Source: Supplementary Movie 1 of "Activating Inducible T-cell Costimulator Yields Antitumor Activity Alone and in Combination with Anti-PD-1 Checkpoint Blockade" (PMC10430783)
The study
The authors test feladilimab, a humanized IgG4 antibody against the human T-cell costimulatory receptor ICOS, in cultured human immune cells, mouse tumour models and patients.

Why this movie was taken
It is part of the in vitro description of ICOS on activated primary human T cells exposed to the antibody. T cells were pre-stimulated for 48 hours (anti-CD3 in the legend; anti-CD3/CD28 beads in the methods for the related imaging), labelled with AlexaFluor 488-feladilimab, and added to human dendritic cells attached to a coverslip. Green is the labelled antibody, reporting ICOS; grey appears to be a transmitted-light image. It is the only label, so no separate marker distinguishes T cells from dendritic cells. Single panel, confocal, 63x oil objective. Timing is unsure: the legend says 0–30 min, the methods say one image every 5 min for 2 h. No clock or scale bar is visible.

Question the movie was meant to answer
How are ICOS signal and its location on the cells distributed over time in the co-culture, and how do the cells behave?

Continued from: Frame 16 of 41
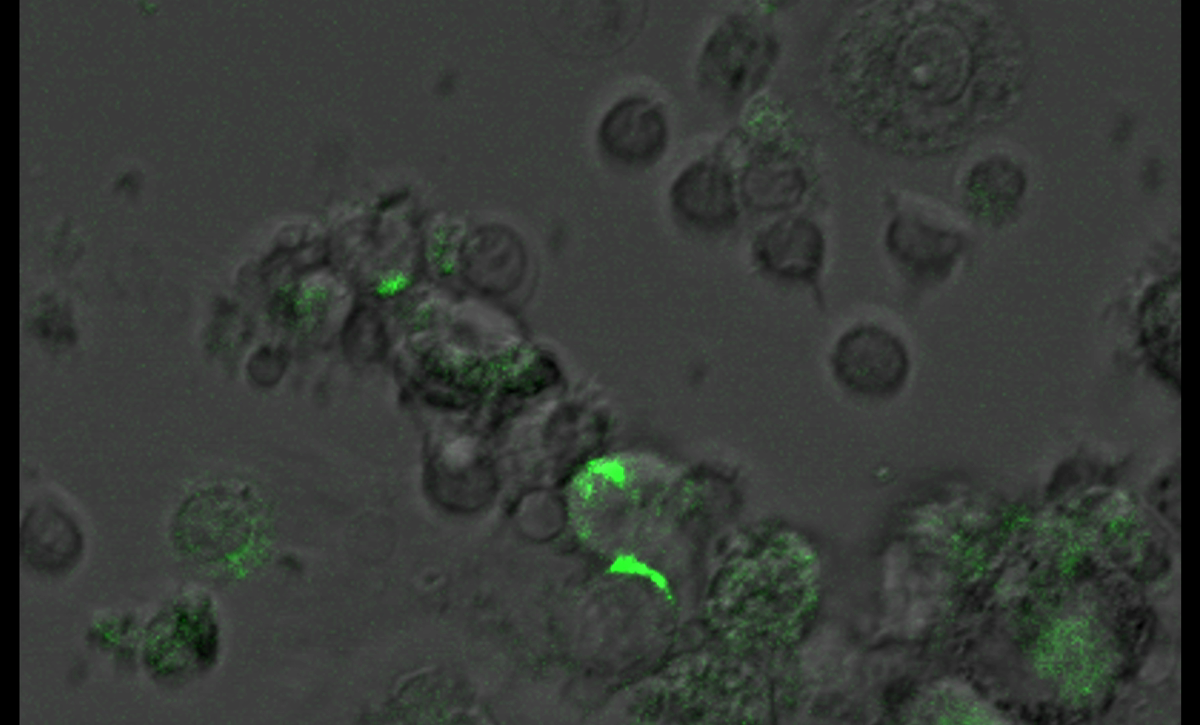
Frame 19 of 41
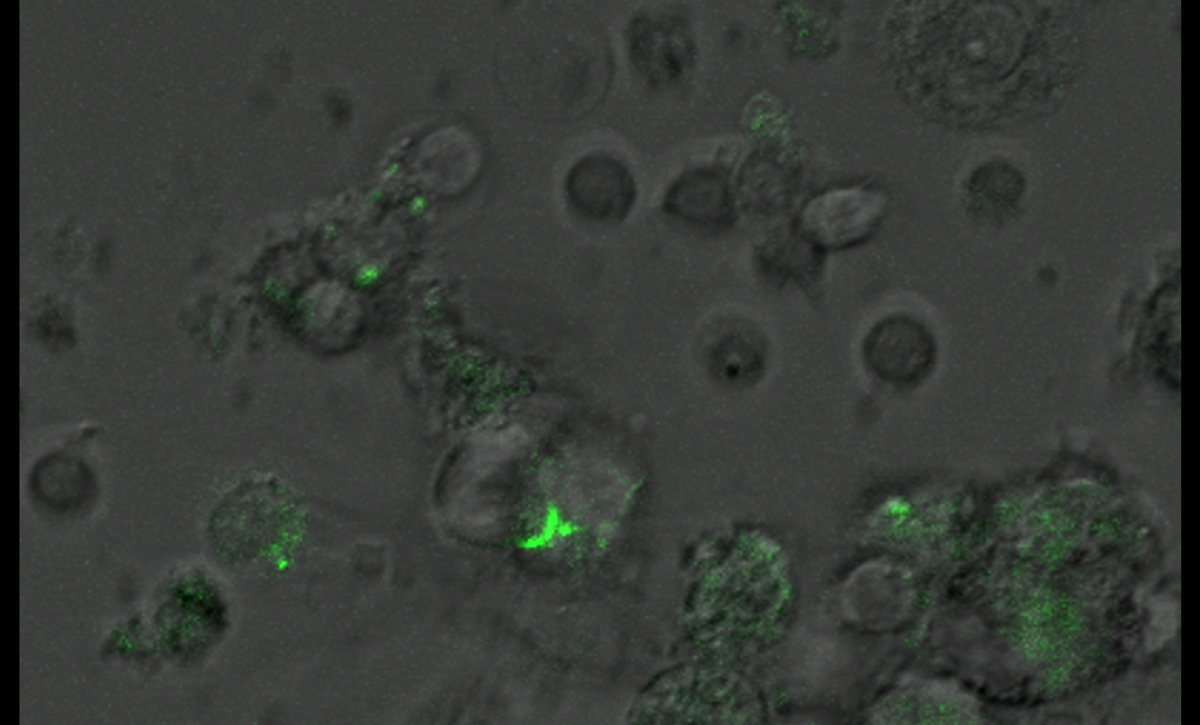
The dense ICOS structure persists but now lies at a different cell boundary. The band turned to the flank of a rounded cell that has its own faint, complete ICOS rim, then became a forked clump between a similar rounded cell and a speckled one, probably the blast cut near its surface. A faint rim with one dense cap is how capped T cells look in this movie, so the cap may belong to that rounded cell, a second ICOS-positive T cell, instead of the blast. The second polar patch has vanished, by merging, dispersal or loss of focus. A faint, defocused outline resembling the earlier partner remains below, so my case for a lasting contact with that cell is weaker. A pre-clustered cap carried between neighbours fits at least as well, though identities are uncertain. The fork's inner arm could be a membrane fold, clusters joining the cap, or uptake.

A solitary, finely speckled cell has condensed its edge beads into a bright punctum without a visible partner, supporting antibody-driven clustering. The cluster has thinned and partly separated, yet its compact ICOS patch persists. An almost unlabelled cell, probably the angular crawler, has joined the trio, showing that adhesion does not require much detectable ICOS.

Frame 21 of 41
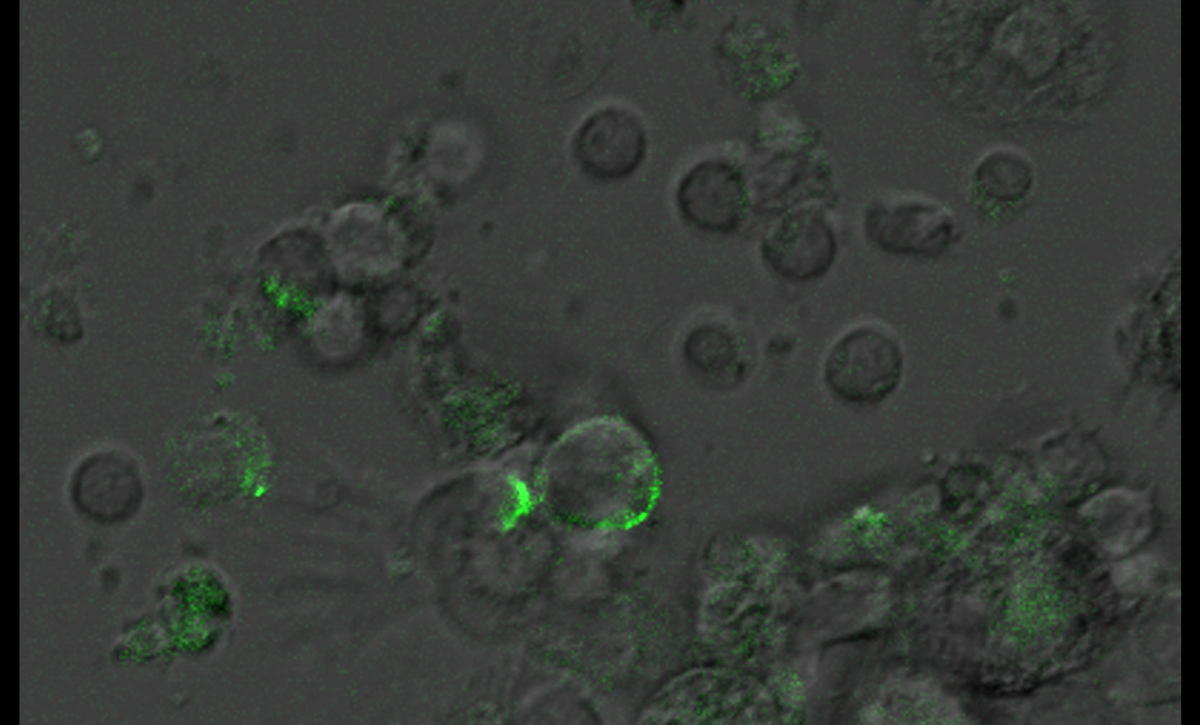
The large blast still has ICOS beside it in two surface pools: a dense band at its neighbour's boundary and its own beaded rim, thickest on the flank away from that contact. Last time's speckled cell is probably this blast, then cut near its surface; with its outline now sharp, its interior is mostly unlabelled, which argues against bulk antibody uptake. The band has lost its fork and sits slightly outside the round outline, joined to it by faint beads. It could be the blast's narrow, contact-facing pole, clustered ICOS stuck to or pulled off by the large, faint neighbour (trogocytosis), or that neighbour's own cap; one plane cannot distinguish these.

The solitary cell keeps its punctum, so that cluster is stable without a visible partner. In the cell cluster, the compact patch is not visible, while a broader one lies between two rounded cells where a similar patch showed a few images ago. The focal plane has shifted here, so the two patches probably lie at different levels and need not have been redistributed. The nearly unlabelled crawler has probably detached from the trio, so that adhesion was brief.

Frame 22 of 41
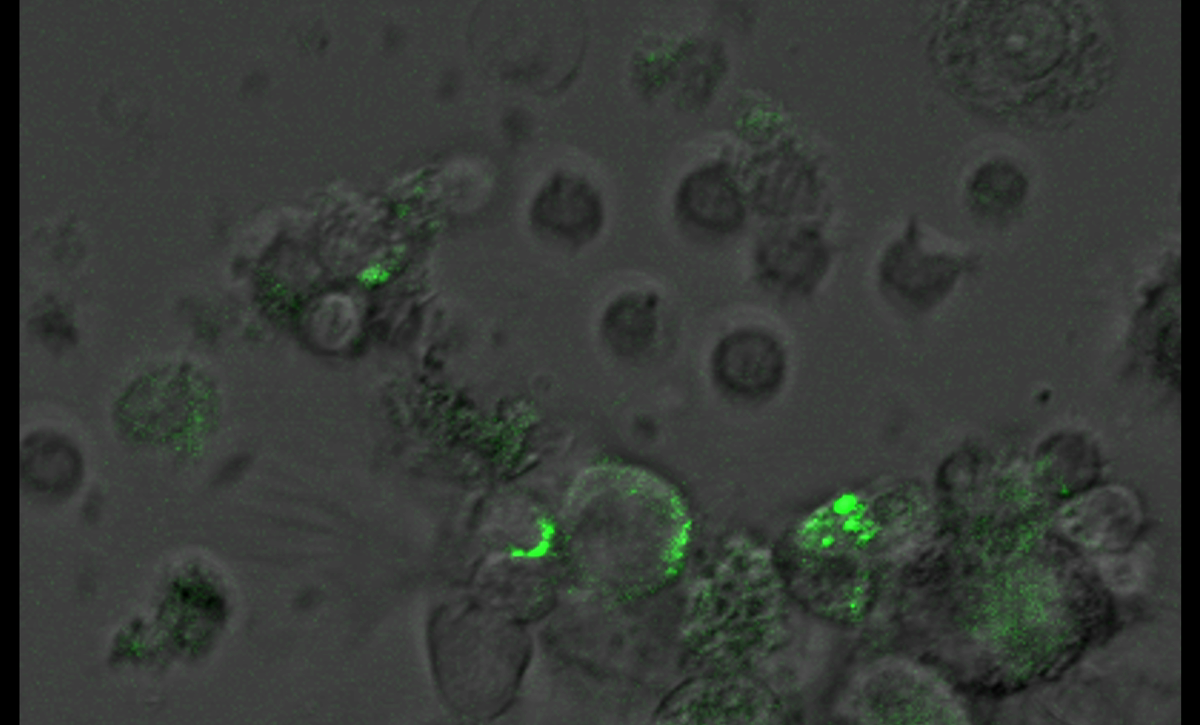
The large blast and the dense ICOS band now look like parts of two cells. The band has become a sharp hook along the edge of a smaller rounded neighbour, at its boundary with another cell, while a gap separates it from the blast. The neighbour may carry its own capped ICOS, or have taken clustered ICOS and antibody from the blast by trogocytosis. I may therefore have merged two T cells when I described one blast with a cap and a regained rim. The blast itself keeps its ICOS in beads on the far flank, with little interior signal.

Beside the granular cells, a cell now shows bright, coarse ICOS clumps. A small patch already sat at this margin in the previous images, so the cell has probably come into the focal plane as it was carried along with the granular aggregate. The clumps could be patched receptor, endosomes, Fc-mediated uptake by a dendritic cell, or autofluorescent granules.

The cell cluster's compact patch is back in its old place, so its absence was a matter of focus. The solitary cell's punctum has given way to speckle, unless it too left focus. The nearly unlabelled crawler has extended two pointed protrusions, so active shape change does not require much detectable ICOS.

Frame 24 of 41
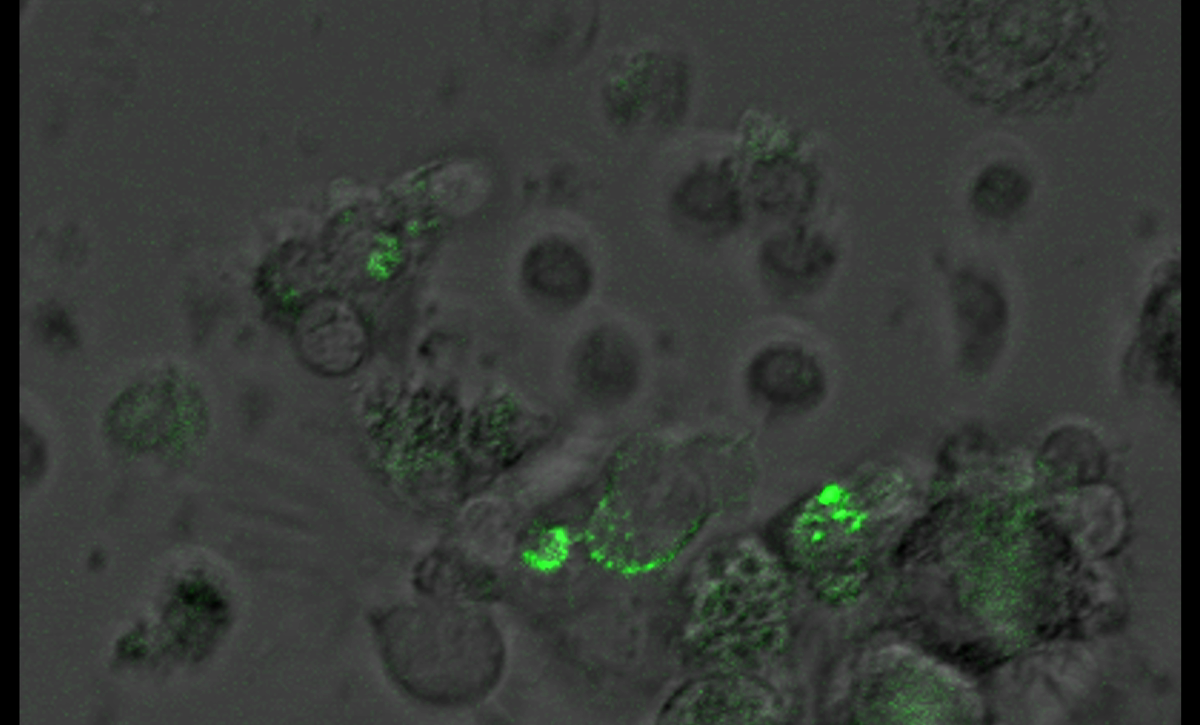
The large blast has polarised: a broad, ICOS-poor front, probably a lamella, spreads away from the cluster while most of its labelled ICOS lies along the opposite edge. The dense flank beads have given way to a beaded arc around the rear, as rearward cortical flow or rotation of the cell would produce. The sharp hook has rounded into a compact, cup-like clump, now linked to that rear edge by a narrow beaded bridge. This makes it a good candidate for the blast's own uropod, so assigning the hook to a second cell was premature. A membrane tether between two cells, including one left by trogocytosis, remains possible. The blast's body has shifted slightly away from the clump, as expected if that end trails.

The cell beside the granular cells keeps its coarse clumps, with the largest at the same pole, so their appearance was not a passing flicker; uptake and surface patches remain indistinguishable. The nearly unlabelled crawler has probably elongated and moved on, its two points no longer evident.

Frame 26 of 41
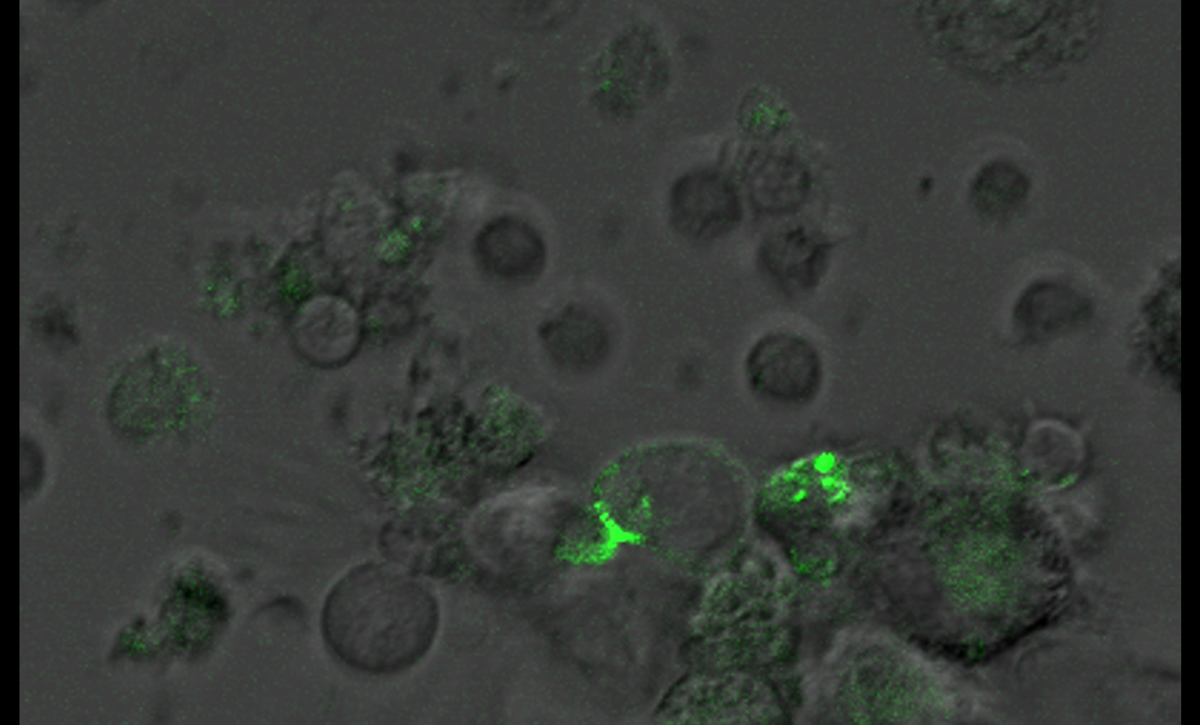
The large blast has withdrawn its broad front, rounded into an oval and concentrated its brightest ICOS where its narrow bridge used to be. The beaded rear arc is nearly gone, leaving a faint rim, while a dense fork fills the boundary with the small labelled body. Cortical flow probably swept the arc's crosslinked receptor there, although rotation or refocusing could also hide it. Meanwhile the cup-like clump has spread into a speckled sheet around a darker interior.

One arm of the fork runs along that boundary and another reaches under or into the blast, as receptor trapped where cell surfaces meet would appear. That revives a two-cell contact, with antibody bridging or trogocytosis possible, and makes my uropod reading less secure; a folded uropod still fits.

The cell beside the granular cells keeps its coarse clumps at the same pole and now nearly abuts the blast, yet ICOS has not gathered at that boundary. Proximity alone therefore does not recruit it.

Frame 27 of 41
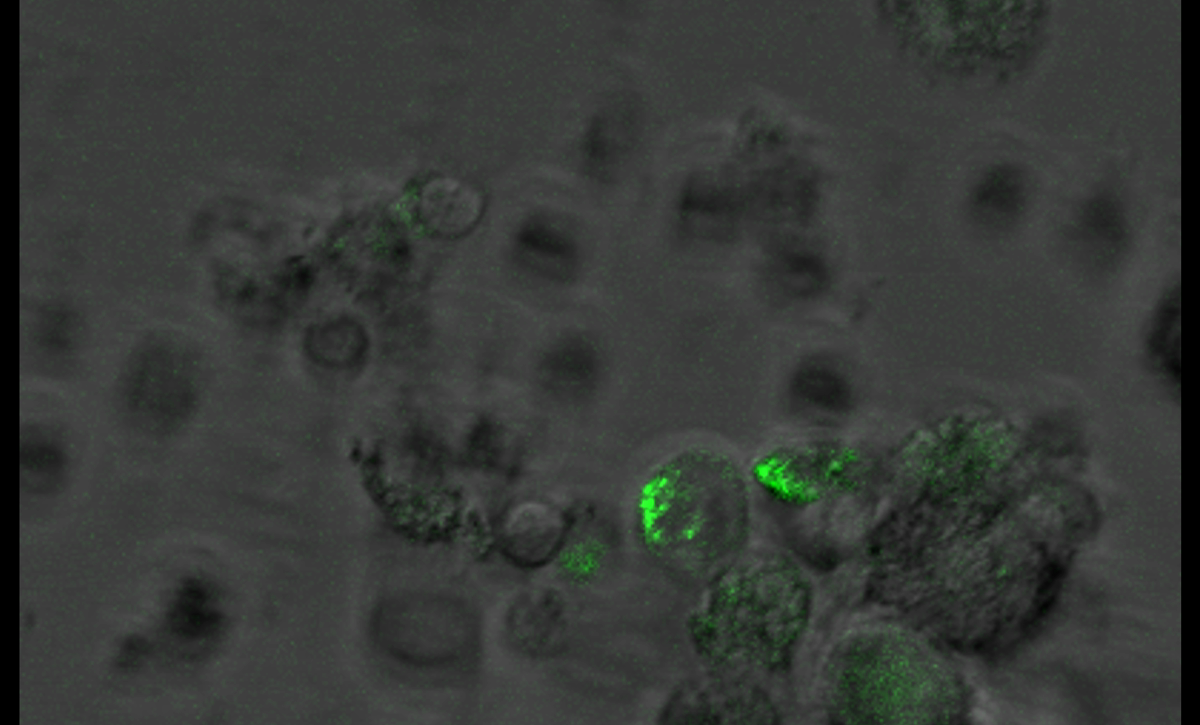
The large blast has probably separated from the small labelled body and kept nearly all of the dense ICOS. The fork that joined them is gone and a clear gap lies between them, while the blast, now rounder and narrower, carries a clumped crescent on the side that faced the old contact. The body left behind holds only a small share of the label, perhaps a seventh, and almost none of the bright signal, although the clump outside the blast held about half the label two images earlier. The clustered receptor therefore seems to have stayed with, or been drawn into, the blast. This favours the clump as the blast's own capped, uropod-like pole, retracted by the cortex, over ICOS anchored by a partner. The body left behind is dim and diffuse, so it could be a shed, ICOS-bearing fragment or another T cell. Focus has shifted strongly, however, so a bridge or more label outside this plane could remain. The blast's inner clumps may be tilted surface or early endosomes.

The cell beside the granular cells now shows its densest ICOS at a tapered tip pointing toward the blast. With so large a change of plane this may be another level of the same cell, so it is not evidence of recruitment, and the blast shows no matching accumulation.

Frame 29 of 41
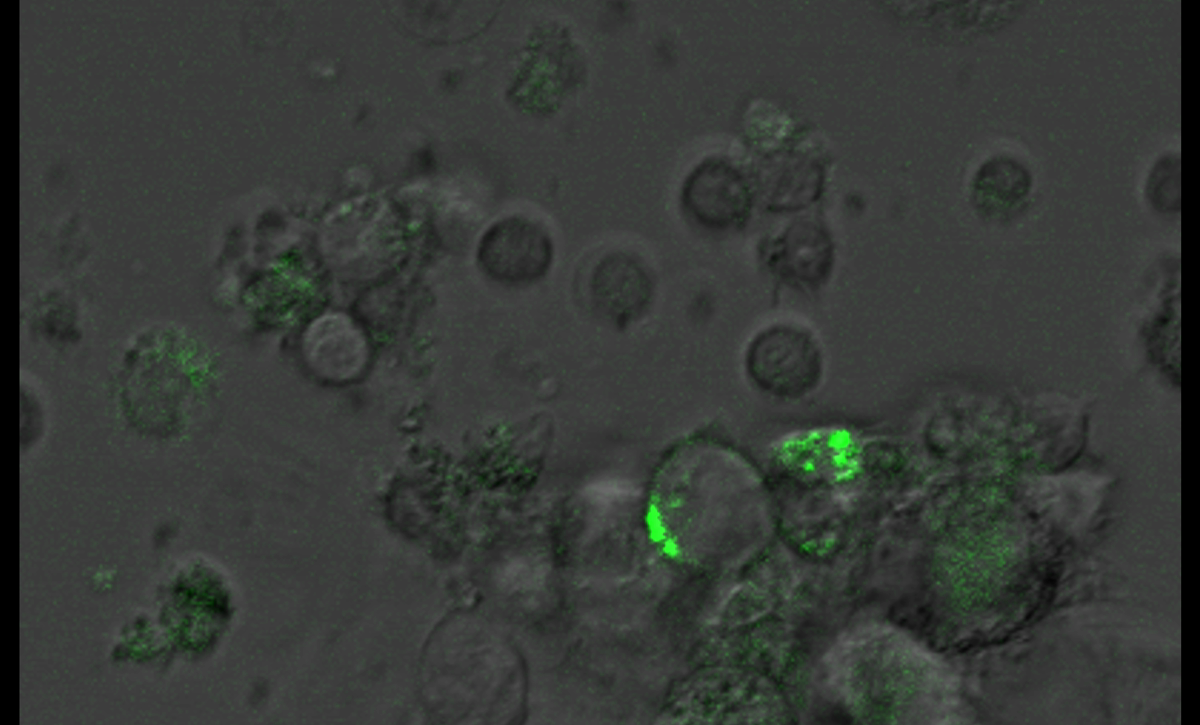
The large blast keeps its ICOS as a one-sided surface cap, now packed into two dense adjoining clumps along the flank that held the crescent. Its outline is sharper and wider, as if cut nearer the middle, and the inner clumps have shrunk to a few faint beads. Most were therefore probably tilted surface patches, though slight early uptake remains possible. Cortical actin probably holds the crosslinked receptor here. A faint, defocused cell may lie against the cap, so a contact cannot be excluded, and the small labelled body is no longer visible in this plane.

The cell beside the granular cells now nearly touches the blast on its opposite flank, yet neither cell concentrates ICOS at that boundary. Its clumps have returned in exactly the arrangement they had before the focus shift, the largest at the far end, so the tip accumulation was a different level of the same cell and no receptor need have moved. Clumps that keep their positions like this behave less like surface patches swept by cortical flow and more like fixed vesicles or granules. A weaker patch below probably belongs to a separate round cell. Several small round cells, now in focus, remain barely labelled, again showing uneven ICOS expression.

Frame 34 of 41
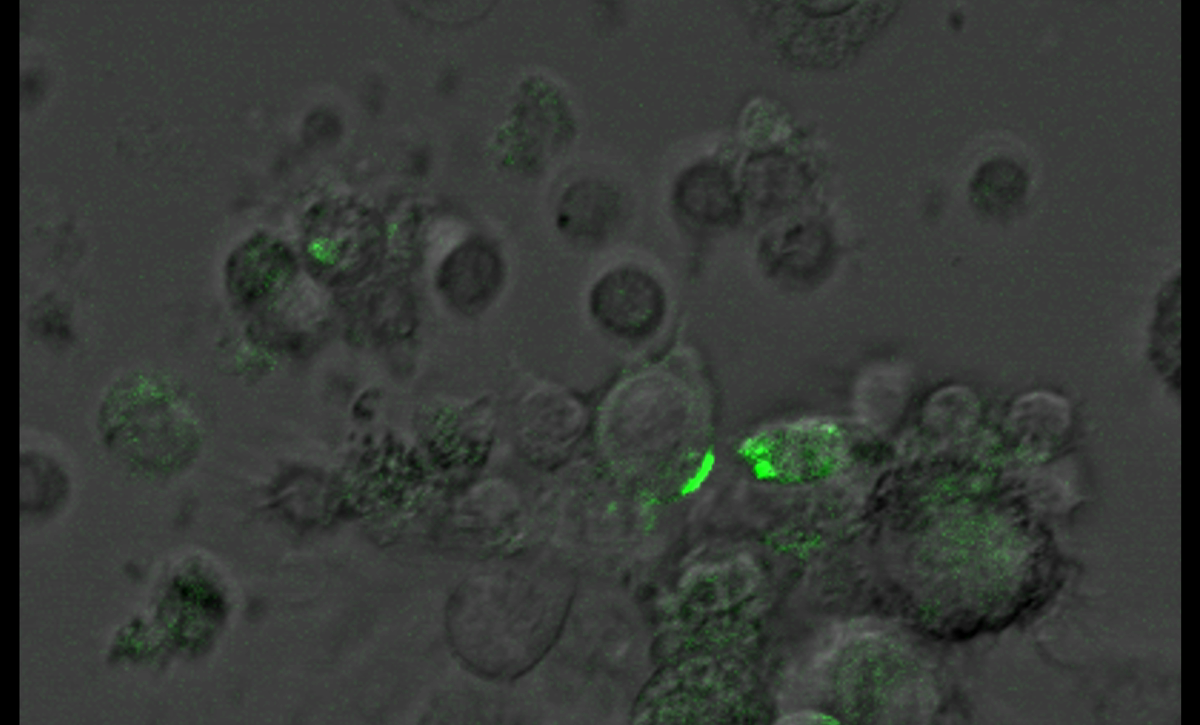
The large blast keeps its ICOS in one cap, but the cap has loosened, re-compacted and travelled about a third of the way around the cell. Its two clumps first spread into a beaded arc on the same flank, then gave way to a smooth, dense crescent at the lower edge, which now lies on the lower side facing the clumped cell. Crosslinked receptor coupled to cortical actin could be swept like this, or the whole cell could have rolled. The blast has extended a thin, weakly labelled protrusion opposite the cap and shifted that way, leaving faint beads below; this strengthens a trailing, uropod-like reading. Its interior stays mostly unlabelled, so bulk uptake remains unlikely.

The clumped cell first kept its fixed arrangement of clumps, then showed dense ICOS at the tapered end facing the blast, the same pattern it showed at the earlier focus shift. This is again probably a second level of the cell and not receptor moving to the tip. The cells nearly touched but now have a gap of about a fifth of a blast diameter, so a stable synapse is not shown. The clumped cell still drifts with the granular aggregate it sits on.

In the cluster, a round cell showed coarse clumps and then a compact patch near a cell–cell boundary replaced them in view, probably through refocusing.

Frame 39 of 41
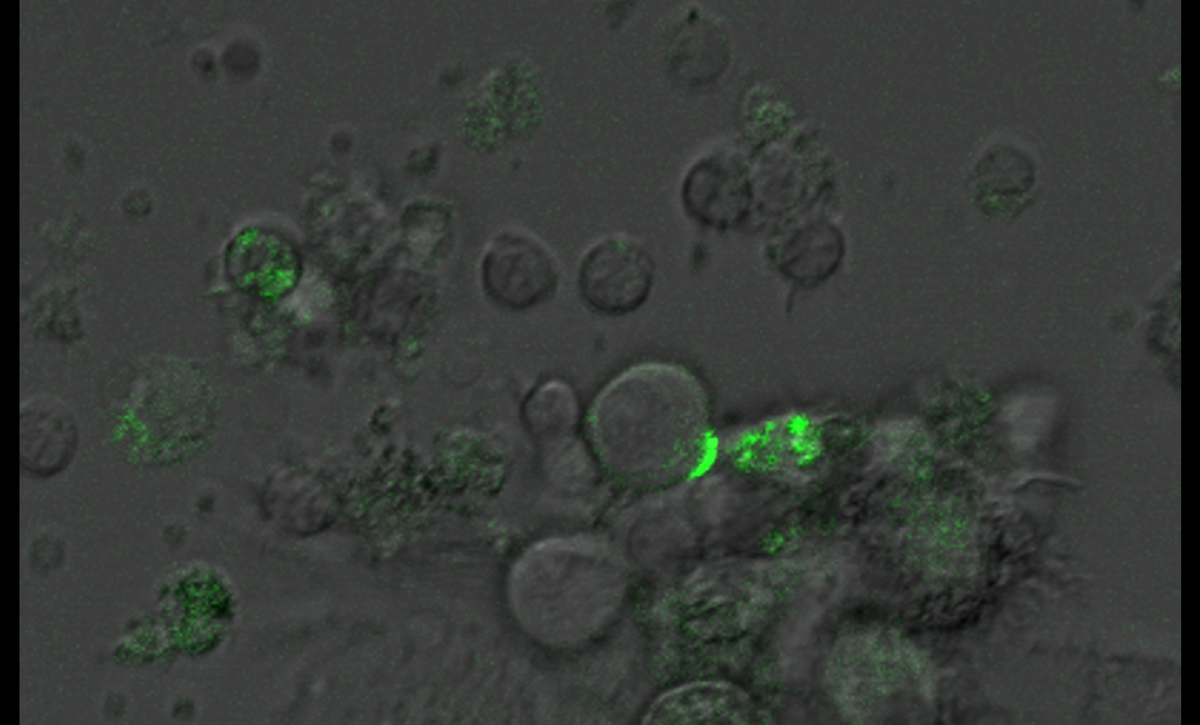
The large blast has withdrawn its protrusion and become nearly round, yet its ICOS cap has stayed dense and kept facing the clumped cell. The cap therefore does not depend on an elongated, migrating shape. The blast's body made little net progress, so I overweighted its shift as support for a trailing uropod. Cortical actin probably still holds the antibody-crosslinked receptor, and the mostly unlabelled interior gives little sign of bulk uptake.

The cells came close to touching, and a narrow gap now remains in this plane. The clumped cell again shows its familiar fixed arrangement, with the largest clump toward its far end, so its signal has changed with the focal level and matched recruitment is not shown. Clumps fixed in place for so long suggest vesicles or granules inside the cell more than mobile surface ICOS. A weakly labelled, two-lobed cell, or a pair, now abuts the blast's opposite flank without gathering ICOS there.

In the cluster, the compact patch is out of view while the adjacent round cell again shows the coarse clumps it carried before. Refocusing explains this best; surface patching and uptake remain possible origins of the clumps.

